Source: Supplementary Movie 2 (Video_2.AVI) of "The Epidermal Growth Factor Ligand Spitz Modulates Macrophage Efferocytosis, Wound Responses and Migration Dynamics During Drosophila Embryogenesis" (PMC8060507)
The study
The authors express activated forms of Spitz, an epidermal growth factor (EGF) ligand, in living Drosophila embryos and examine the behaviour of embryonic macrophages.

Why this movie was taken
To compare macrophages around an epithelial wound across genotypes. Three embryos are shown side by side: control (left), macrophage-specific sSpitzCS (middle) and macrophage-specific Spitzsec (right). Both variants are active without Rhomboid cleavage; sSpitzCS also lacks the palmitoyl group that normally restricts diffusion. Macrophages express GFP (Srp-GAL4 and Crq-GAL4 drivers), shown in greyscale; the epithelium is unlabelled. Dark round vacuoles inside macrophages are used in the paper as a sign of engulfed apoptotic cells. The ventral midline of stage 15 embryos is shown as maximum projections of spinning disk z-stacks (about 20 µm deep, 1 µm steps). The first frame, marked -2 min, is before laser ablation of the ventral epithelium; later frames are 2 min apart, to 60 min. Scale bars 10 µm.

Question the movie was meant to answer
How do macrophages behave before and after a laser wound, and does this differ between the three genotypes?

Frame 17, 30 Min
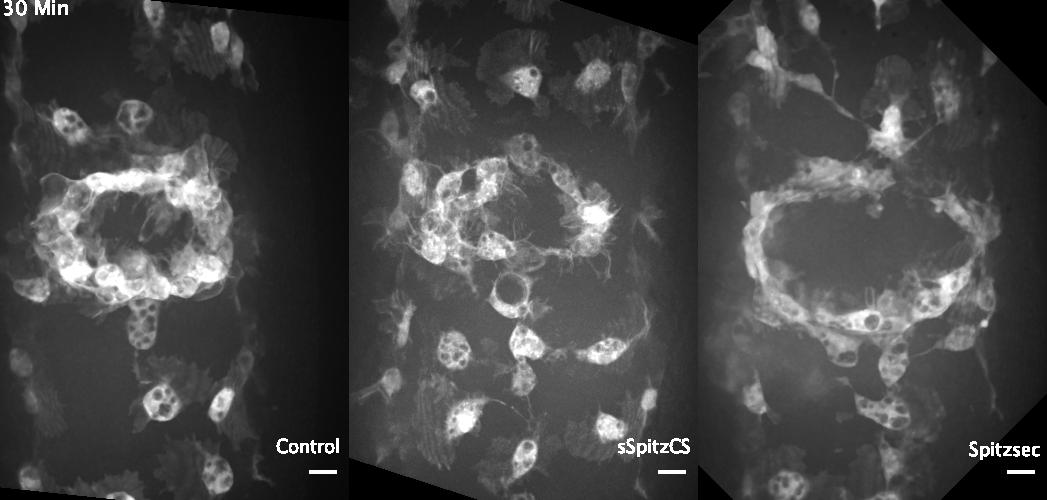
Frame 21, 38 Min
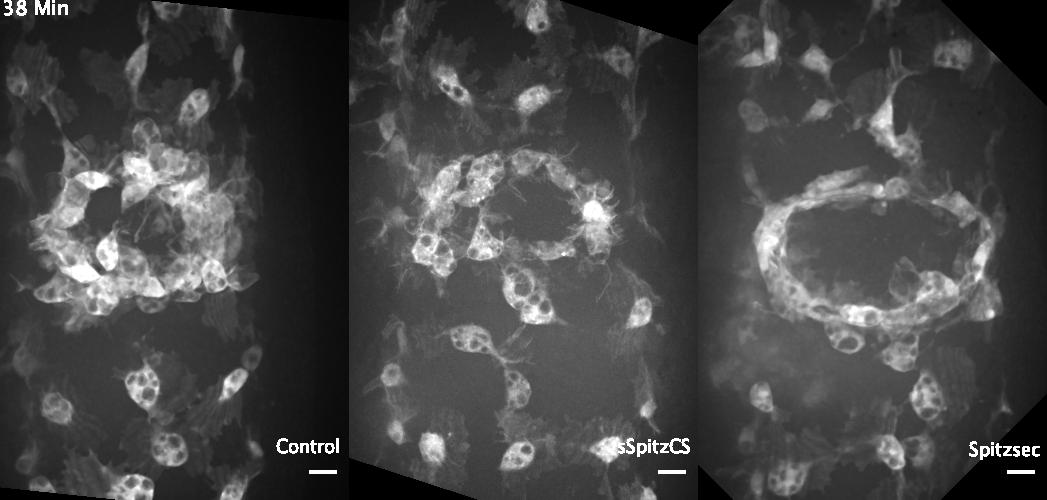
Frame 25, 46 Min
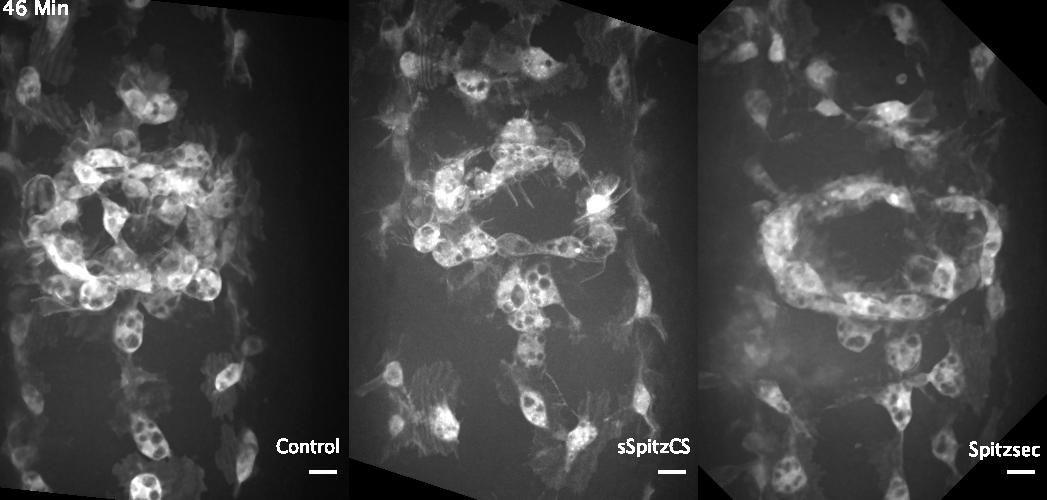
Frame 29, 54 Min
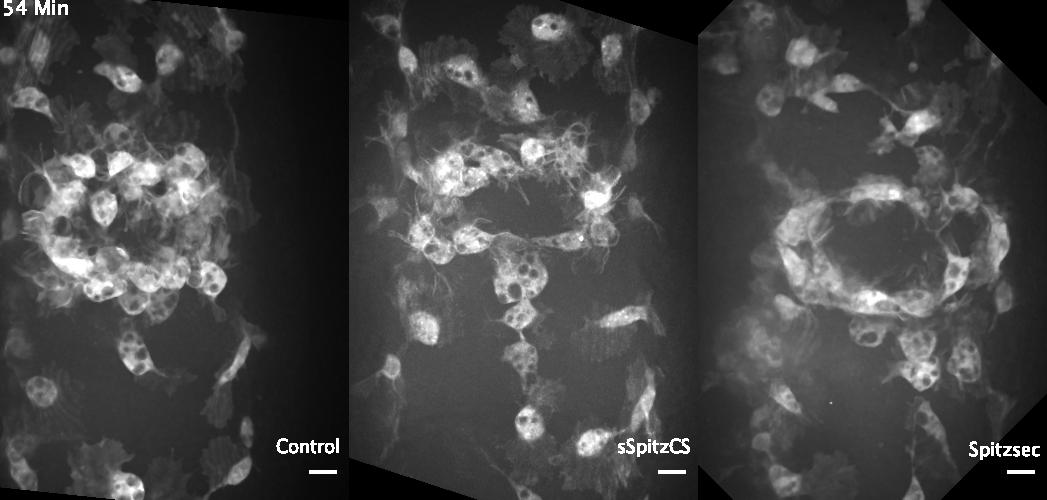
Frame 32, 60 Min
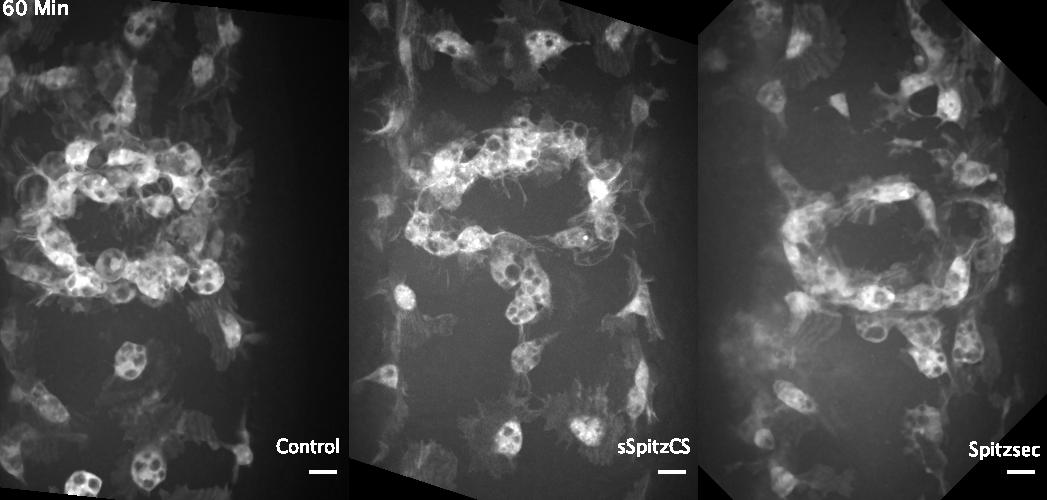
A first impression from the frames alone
One early-arriving macrophage leaves its rim and crosses the open wound to the opposite side. Seen: a bright vacuolated cell, apparently at the lower rim since 0 min, raises spikes into the opening at 34-38 min. It sits inside at 40-42 min with a thin process toward the far rim, becomes spindle-shaped at 46 min, has several processes at 48 min, rounds at 50-52 min and joins the upper rim by 58 min. The shape sequence suggests extension, attachment and pulling, not passive carriage. For the first 30 minutes cell bodies stay out of the opening. Inference: the floor becomes adhesive late (new matrix, debris or advancing epithelium), or the cell uses processes from the far rim as a bridge.

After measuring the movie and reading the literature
A macrophage leaves the rim, crosses a wound
In one control fly embryo, a single immune cell that had shifted only slowly at one edge of a fresh wound for about half an hour put out thin arms, crossed the open middle in the projected image and joined the cells on the opposite edge, most likely by moving itself.

Depth, epithelium, matrix and debris cannot be tested in this single-colour projection, and the event is one cell in one of three wounded embryos. What follows is about that cell.

Macrophages gather round a laser wound as a packed ring with an empty middle. In the control embryo one of roughly 14-18 detected ring bodies leaves the lower rim, crosses the middle and joins the upper rim. It moves about 22.5 um between 38 and 58 min; independent template tracking gives 21.1 um. A kymograph shows one diagonal between the rims, and a detector for isolated bodies finds the cell in every frame from 38 to 56 min. The detector also finds a body inside the sSpitzCS opening at 0-8 min, so its silence inside the control opening before 38 min carries weight for bright, isolated cells.

Part of the displacement is shared: left-rim cells move 5-8 um the same way. About 13-17 um remains, made in bursts up to about 3.5 um/min, with spikes before detachment and spindle, many-armed and round shapes. Published wound hemocyte speeds are 2.5-3.5 um/min. Self-movement is the best reading, about 80%, but it is an inference.

The cell was in place in the first post-wound image, so early arrival was not seen.

Why it crosses is untested. Fine ridges in the middle of the opening rise from about 0.01 of its area at 0-6 min to 0.15-0.23 at 26-36 min, just before the cell lets go. This fits both a bridge of protrusions and a floor that becomes permissive late; it also includes ring contraction and the cell's own spikes. The cell dims while the ring does not, yet stays sharp, so a route beneath the wound remains open. A debris target is equally untested.

Video_1 has no wounds. In the other two embryos no cell crosses. The paper counts cells at 1 h; in the text read and in Figure 5, Data_Sheet_1 and Image_1 the crossing is not described, though Figure 5A appears to show this embryo's end state. The nearest paper says wound macrophages reach out with long filopods rather than leave the edge; another reports engulfment of the wound-centre core. What is left as new is one body leaving the edge and reaching the far rim. A classic embryo wound-imaging paper could not be read. This is a modest lead: count crossings in many z-stacked wounds with membrane and debris labels.

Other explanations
1. Passing beneath the wound at another depth (about 40%; compatible with active movement). For: the cell dims 231 to 190 while ring brightness stays 167 to 166, so not bleaching; but the companion also dims, 143 to 106. Against: sharpness stays 0.055-0.086, near focused cells (0.07), unlike blurred deep cells (0.02). A maximum projection picks the sharp plane, so depth remains unknown.
2. Mainly carried by closing tissue or drift (about 10%). For: 5-8 um shared motion. Against: bursts, shape changes, kymograph.
3. Attraction to unlabelled debris (about 35%, untested). For: wound-centre necrotic core is engulfed in embryos. Against: no uptake seen.
4. Contact repulsion from a crowded rim (about 20%, untested); it then joins another crowded rim.
5. Two cells confused: applies only to the link with 0 min (about 15%).
1, 3, 4 and bridging overlap; figures do not sum to one.

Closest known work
Nearest, opened: PMC7262594 (passages). Stage 15 embryo wounds; macrophages extend very long phagocytic filopods to reach material 'rather than leave the wound edge'. Same: setting, long processes into the opening. New here: one body leaves the edge and reaches the opposite rim.
PMC11392819 (passages): embryo wounds; engulfment of the necrotic core in the wound centre. No rim-to-rim crossing in passages read.
PMC12254109 (passages): pupae; cells at the wound edge no longer mainly chemoattractant-driven.
PMC6113741 and PMC6101747: pupae; hemocyte speed, debris clearing, moving toward or away from wounds.
PMC6432709, PMC4194352, PMC4503800, PMC3629559, PMC13614384 (passages): recruitment, motility or attachment; no crossing found.
The 2005 embryo wound-imaging paper by Stramer and colleagues, a likely place for this, could not be read, so absence from print is not shown.

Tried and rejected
Wound area by fixed threshold leaks into the outside background. Left/right interior brightness is contaminated by the cell. Strip registration is a bound only, as cells move. Column-wise rim gaps are noisy. Template tracks of the companion (match 0.47), lower-right cell and upper-rim cells are unreliable or hop; only the lower-left cell (0.86) is solid. Sharpness as a depth test separates blurred from focused cells but cannot give depth in a projection. My earlier statement that early sheets weaken the late-floor idea was too strong: measured coverage is near zero until 8 min and rises mainly after 24 min. One script failed, rerun as a check.

